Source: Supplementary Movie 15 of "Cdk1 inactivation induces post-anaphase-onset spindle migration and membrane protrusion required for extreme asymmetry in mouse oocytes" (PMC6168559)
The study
The authors film live mouse oocytes, removed from their surrounding follicle cells, during the first meiotic division. They use small-molecule inhibitors to test how the cell-cycle kinase Cdk1, the spindle and the actin cytoskeleton contribute to this division.

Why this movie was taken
It belongs to a set comparing oocytes with and without a spindle. This oocyte has an intact spindle (no nocodazole, the spindle-depolymerising drug used in companion movies) and was treated with the Cdk1 inhibitor flavopiridol at 6 h after germinal vesicle breakdown (GVBD, the start of meiosis I). Green is the spindle (SiR-Tubulin, microtubules); red is the chromosomes (fluorescently tagged histone H2B); overlap looks yellow to orange. Fluorescence is a maximum projection of a confocal stack (about 50 µm deep, 3.5 µm steps) merged with brightfield, which shows the oocyte outline. Single panel, 12 frames, 5 min apart; the clock shows hours:minutes after GVBD, from 06:00 to 06:55. No scale is given for the movie.

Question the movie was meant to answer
With an intact spindle and Cdk1 inhibited, what happens to the spindle, the chromosomes and the oocyte outline, and when?

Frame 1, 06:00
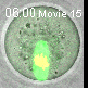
The oocyte is in meiosis I before chromosome separation, and its spindle is already placed for a very unequal division. The SiR-Tubulin barrel spans about half the cell's diameter and has one pole against the cortex. The H2B-labelled chromosomes form a single ragged mass around the spindle's middle, with a few projecting toward the poles, so the paired homologues are roughly aligned and have not segregated. The cell outline is round, with no bulge or polar body.

From other work, the mouse oocyte spindle assembles without centrioles from many microtubule-organising centres, then moves to the cortex in an actin-dependent way. Cdk1–cyclin B keeps the cell in M phase. Normally the APC/C destroys cyclin B and securin together, so Cdk1 activity falls as separase is freed to cut the cohesin holding homologues together. Anaphase follows, and actomyosin pinches off a small polar body.

Flavopiridol, added at about this time, lowers Cdk1 activity directly, without requiring securin destruction. It therefore tests whether Cdk1 loss alone can trigger spindle remodelling and cortical contraction, and whether chromosomes separate too. The drug also inhibits other Cdks, including Cdk9, so Cdk1 specificity is an assumption. No response is visible yet, making this frame the baseline.

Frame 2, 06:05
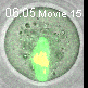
The spindle has begun to remodel while most chromosomes stay together. Its inner end reaches deeper into the cytoplasm while the other stays at the cortex, making it nearly a tenth longer, and the inner half tapers more. SiR-Tubulin also spreads as a faint fringe beside the chromosomes on one flank. This probably reflects falling Cdk1 activity: as Cdk1 phosphorylation is lost, motors and crosslinkers such as PRC1 can, in other cells, switch to anaphase-like microtubule bundling and sliding. Slight tilting of the spindle could account for some of the apparent lengthening.

The main H2B mass shifts slightly inward, leaving a small piece toward the cortical pole where a projection had been. That piece may be a lagging bivalent or a separated homologue; its size cannot tell us, and the mass has not split into two sets.

The cortex flanking the outer pole looks a little straighter, giving a blunt point there. This may be the first local contraction or pole pressure, but it is slight and needs later frames.

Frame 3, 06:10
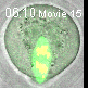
The oocyte has entered an anaphase-like division within five minutes. The H2B mass has split into two sets of similar size along the spindle axis, and both lie nearer their poles than the single mass did. The spindle lengthens only slightly, so most of the separation is probably poleward movement (anaphase A). SiR-Tubulin fills the gap between the sets and the spindle is wider there, with pointed ends. An even split suggests separase has cut arm cohesin. In mouse oocytes securin alone can hold separase in check (PMC12017502), so losing Cdk1–cyclin B is probably not enough by itself: securin may already have been falling at this stage, or may fall quickly after Cdk1 inhibition, as seen in checkpoint-arrested oocytes (PMC3969274). Whole bivalents pulled apart unequally cannot be excluded. The small piece near the cortical pole now looks more like a leading chromosome than the lagging bivalent I suggested.

The cortex has begun to protrude. The flanks around the outer pole flatten, and a low dome, a bit over a quarter of the cell's width, rises beyond the old outline there with the spindle pole inside it. Actomyosin contraction probably draws in the flanks and lets the cortex over the pole bulge, while the elongating spindle may also push outward. No furrow or cut-off polar body is present.

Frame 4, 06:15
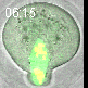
The oocyte is now pushing out a polar body while anaphase continues. The low dome has grown into a blunt, steep-sided bulge about a third of the cell's width, containing the outer spindle pole and the leading part of the outer chromosome set, whose inner end still lies level with the bulge's base. The bulge is wider than the pole and has cytoplasm on both sides, and the spindle is no longer than before. This weakens spindle elongation as the main push. More probably, actomyosin contracts around the bulge's base while internal pressure inflates the cortex over the pole; in mouse eggs dividing in meiosis II, a similar cortical protrusion survives loss of spindle microtubules but is blocked by myosin inhibition (PMC3179692). The shoulders are sharp, but there is no narrow neck yet, and the spindle still runs through unbroken.

The two H2B sets are about 40% farther apart within that constant spindle length, supporting anaphase A. One H2B piece trails the inner set on the midzone side, probably a late-moving chromosome, while the small leading piece has merged with the outer set. SiR-Tubulin remains broad between the sets, not yet compacted into a midbody. The base still sits well outward of the midzone.

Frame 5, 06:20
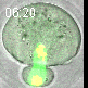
The oocyte has begun cytokinesis: a furrow now pinches the bulge's base in to the spindle's flanks, while the polar body beyond it widens from about a third to two-fifths of the oocyte's width and now holds the whole outer chromosome set. The earlier straight flanks have rounded or flattened beside the neck, so contraction has probably concentrated from a broad cortical zone into an actomyosin ring.

The ring now lies about midway between the H2B sets, because its cortex has moved inward while the outer set moved farther out. Midzone signals, such as centralspindlin and RhoA in other cells, could help place it there. The midzone has narrowed by roughly a third, consistent with the ring squeezing microtubules or the spindle bundling itself. SiR-Tubulin is at the limit of the display throughout the spindle, and the strong band at the neck is the dark cell edge showing beneath it, so only the narrowing, not the brightness, speaks for compaction.

The sets separate by about another 20% although the spindle is slightly shorter, again favouring anaphase A. The trailing piece has rejoined the inner set, and the outer set is compact. Microtubules still cross the neck, so abscission has not occurred.

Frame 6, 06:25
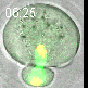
The contractile ring keeps closing while the polar body stops growing: the microtubule bundle at the neck narrows to roughly half its earlier width, yet the polar body stays about two-fifths of the oocyte's width. Most of its volume was therefore set before this step, and contraction now mainly serves separation. The SiR-Tubulin forms an hourglass, broad on either side of the neck, which fits a ring gathering midzone microtubules toward a midbody. Self-bundling may help, but no distinct midbody is resolved and the bridge remains continuous.

The H2B sets move only slightly farther apart, so fast segregation is nearly over. The inner spindle no longer projects beyond its chromosomes, which now cap its end; this suggests the polar microtubules are shortening or disassembling, although a slight tilt could contribute. The inner set's midzone-facing tail shortens, while the outer set flattens against the polar-body cortex.

The oocyte also looks slightly rounder, perhaps as broad cortical tension relaxes.

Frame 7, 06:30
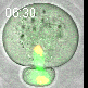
The oocyte has largely finished segregating its chromosomes and is now consolidating the division. The two H2B sets are no farther apart than five minutes ago, so anaphase movement has probably ended. The inner set has drawn in most of its midzone-facing tail and become a tighter wedge at the spindle's end, as trailing chromosome arms gather in.

Furrow closure has also slowed. The microtubule bundle at the neck is no narrower and perhaps slightly wider, although the blurred cell edges there limit precision. The ring may be meeting resistance from packed midzone microtubules, and the bridge remains unbroken. The polar body keeps its size but flattens against the oocyte, whose shoulders are now smoothly rounded, consistent with cortical relaxation.

The outer set has shifted sideways within the polar body while the inner set moves the opposite way. The still-connected spindle has therefore probably swung by some 15–20 degrees about the neck, though rotation of the polar body could contribute.

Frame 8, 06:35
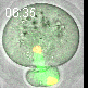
The polar body is now tilting on its neck, and the spindle is bending there. The outer H2B set swings sideways by roughly 30 degrees about the neck while the inner set barely moves. The polar body's outline tilts the same way, one shoulder lifting from the oocyte as the other presses against it, so rotation of the polar body probably explains most of the shift. This corrects my earlier suggestion that the whole spindle swung as one unit: the neck acts more like a hinge. Uneven ring contraction or slack in the surrounding zona could cause the tilt; neither can be judged here.

Microtubules have also spread within the polar body. SiR-Tubulin fills about a third more of it than five minutes ago and now reaches the cortex on the side toward which the chromosomes swung, so the outer half-spindle has probably begun to splay or regrow rather than staying a compact cone. Rotation, which shows the half-spindle from a different angle, could contribute.

The H2B sets are now about 13% farther apart, mostly through this sideways swing, so it is not good evidence of renewed anaphase pulling. The inner set rounds up further as its tail is almost absorbed. The neck shows two edges with SiR-Tubulin running between them, either a short stalk or a tilted view of the ring. The bundle is no clearly narrower and still continuous, so abscission has not occurred.

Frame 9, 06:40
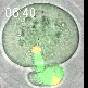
Microtubules inside the oocyte are being lost or bundled: the half-spindle there thins by about a fifth without clearly shortening. At the neck the bundle is at most slightly thinner and much as it was ten minutes ago, so the ring has probably closed about as far as the packed midzone microtubules allow. Thinning away from the neck points to a change in the microtubules themselves rather than to squeezing by the ring. The stalk remains continuous, with no distinct midbody.

Microtubules now look very different in the two cells. In the polar body, SiR-Tubulin extends further along the cortex on the chromosome-bearing side and into the lobe that presses on the oocyte, while the opposite lobe stays dim. This continues the spread seen five minutes ago, probably by splaying or regrowth from the outer spindle half as Cdk1 activity stays low, although rotation could also present that half more broadly in projection.

The polar body shifts farther sideways, one lobe pressing on the oocyte while a gap widens on the other side. The outer H2B set moves with it, supporting the hinge interpretation over renewed anaphase pulling. The inner set stays in place and compact, except for one small piece, probably a chromosome arm, protruding sideways.

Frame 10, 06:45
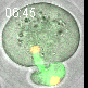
The spindle's inner half is now swinging to follow the tilted polar body, while chromosome segregation stays finished. It leans about 10 degrees more than before, so the bend at the neck partly straightens. The continuous microtubule bundle still seems stiff enough to link the two cells mechanically, and the inner H2B set shifts slightly with it. The distance between the two sets is essentially unchanged.

The polar body keeps tilting, one lobe rising further along the oocyte while the other stays apart. Its outer chromosome set stays almost where it was rather than travelling with the outline. The set may lag or slide a little within the polar body, but the difference is small and a change of viewing angle would also produce it, so the hinge picture still holds.

The protruding piece has merged into the inner set. The inner half-spindle thins slightly near those chromosomes, but the neck bundle is no narrower. The neck looks strongest where the dark cell edge lies beneath it, so it gives no evidence yet of a midbody. The bridge remains unbroken.

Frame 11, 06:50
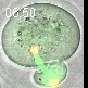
The division is now settling rather than advancing: the polar body rounds up while its connection to the oocyte persists. Its free lobe draws in, so the polar body becomes slightly narrower and less lopsided, and a clearer boundary appears where the other lobe meets the oocyte. Cortical tension is probably restoring a rounder shape, though further rotation could shorten the lobe in projection.

Microtubules retreat from the polar-body lobe that lies against the oocyte: the part of it filled by SiR-Tubulin roughly halves, while the region between the neck and the outer chromosomes stays full. The spread of the past fifteen minutes has therefore begun to reverse, either because the array is disassembling at its edge or because it has turned with the polar body.

The inner half-spindle now runs nearly in line with the two H2B sets, so the bend at the neck has largely straightened. The sets are only a few percent farther apart, too little to show renewed anaphase pulling. The outer set looks flatter against the polar-body cortex. Microtubules thin again beside the inner chromosomes but not at the neck, which suggests loss from the pole side while the midzone bundle persists. SiR-Tubulin is still continuous through the neck, so abscission is not evident.

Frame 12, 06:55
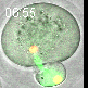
The oocyte ends the movie with a well-formed polar body still joined to it by microtubules. The polar body rounds further, becoming about a tenth narrower. Its chromosomes swing sideways by another 8 degrees or so about the inner set, but the H2B sets get no farther apart. The outer set now looks round rather than flattened against the cortex, so its earlier flattening was probably partly orientation.

SiR-Tubulin keeps fading from the polar-body lobe beside the oocyte, which is now close to ordinary cytoplasm, but still fills the region between the neck and outer cortex, suggesting that the microtubule array has turned or partly disassembled. Microtubules also keep thinning beside the inner chromosomes, while the neck bundle persists with no clear midbody or abscission.

Overall, chromosome separation and a low cortical dome were evident by 06:10, a steep bulge by 06:15 and furrowing by 06:20. This is consistent with Cdk1 loss triggering a coordinated, asymmetric division. Companion oocytes support that reading: another flavopiridol-treated oocyte also divided its chromosomes by 06:10, whereas an untreated and a vehicle-treated oocyte did so only by 07:20 and 07:35. Spontaneous anaphase in this one oocyte is therefore unlikely, though not excluded.

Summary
The spindle, chromosomes and cortex of this oocyte completed most of an asymmetric meiotic division within an hour. At 06:00 the spindle lay with one pole at the cortex and the chromosomes formed one mass. The spindle had begun remodelling by 06:05, and by 06:10 the chromosomes had split into two sets of similar size. The spindle lengthened by only about a sixth, all by 06:10, so poleward movement (anaphase A) probably dominated. The cortex protruded as a low dome over the outer pole at 06:10, became a steep bulge by 06:15, and held the whole outer set by 06:20. A furrow cut in from 06:20, and the polar body reached nearly full width before the neck stopped narrowing at about 06:25. Actomyosin contraction and internal pressure probably drove this, though neither was imaged. Fast segregation was nearly over by 06:25. From 06:35 the polar body tilted on its neck and microtubules spread inside it; they partly retreated from 06:50 as it rounded up, while the oocyte's half-spindle kept thinning. The microtubule bridge was still intact at 06:55, so abscission had not been seen.

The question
The movie answers what happened, and when, clearly to within five minutes. The spindle tapered and lengthened slightly by 06:05, bridged the two chromosome sets at 06:10–06:15, narrowed to an hourglass by 06:25, and persisted through the neck to 06:55. Chromosome separation was visible at 06:10. The outline was faintly blunted at 06:05, domed over the pole at 06:10, steeply bulging at 06:15 and furrowed at 06:20. The movie alone only partly answers why. Companion oocytes make Cdk1 loss a likely trigger: a second flavopiridol-treated oocyte split its chromosomes by 06:10, an untreated one by 07:20 and a vehicle-treated one by 07:35. Inhibition of other Cdks is not excluded. Nor does the movie show whether homologues separated correctly.

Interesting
1. Microtubules became unequal between the two cells. From 06:35 SiR-Tubulin spread through much of the polar body while the oocyte's half-spindle thinned to a narrow strand by 06:55. A companion oocyte given flavopiridol at 4 h also filled its polar body with microtubules and nearly cleared them from its inner chromosomes. In the untreated and vehicle-treated companions the polar-body microtubules stayed more like a half-spindle over the following 45–60 minutes. Low Cdk1 activity or the local cytoplasm might favour polymerisation there. I am fairly sure of the difference, less of its cause, because rotation affects projections and the saturated signal reports extent rather than amount. EB3 comet imaging and three-dimensional analysis would test it.

2. The chromosomes separated within about ten minutes of the first frame. In the companion treated at 4 h, the cortex protruded but the chromosomes stayed together for about 50 minutes and were caught in the cleavage plane. Cdk1 loss alone therefore seems enough for the cortex, while clean separation probably also needs securin to have fallen; securin alone can restrain separase in mouse oocytes (PMC12017502). The timing is firm and the mechanism uncertain. A separase biosensor, securin reporter and chromosome spreads would test it.

3. The polar body tilted after segregation, and the inner half-spindle later realigned with it. The outer chromosomes also swung sideways in the untreated companion, so this is probably not a drug effect. The microtubule bundle may mechanically couple the cells. I am moderately sure of the tilt and unsure of the coupling. Laser-cutting the bundle, or removing the zona, would test it.

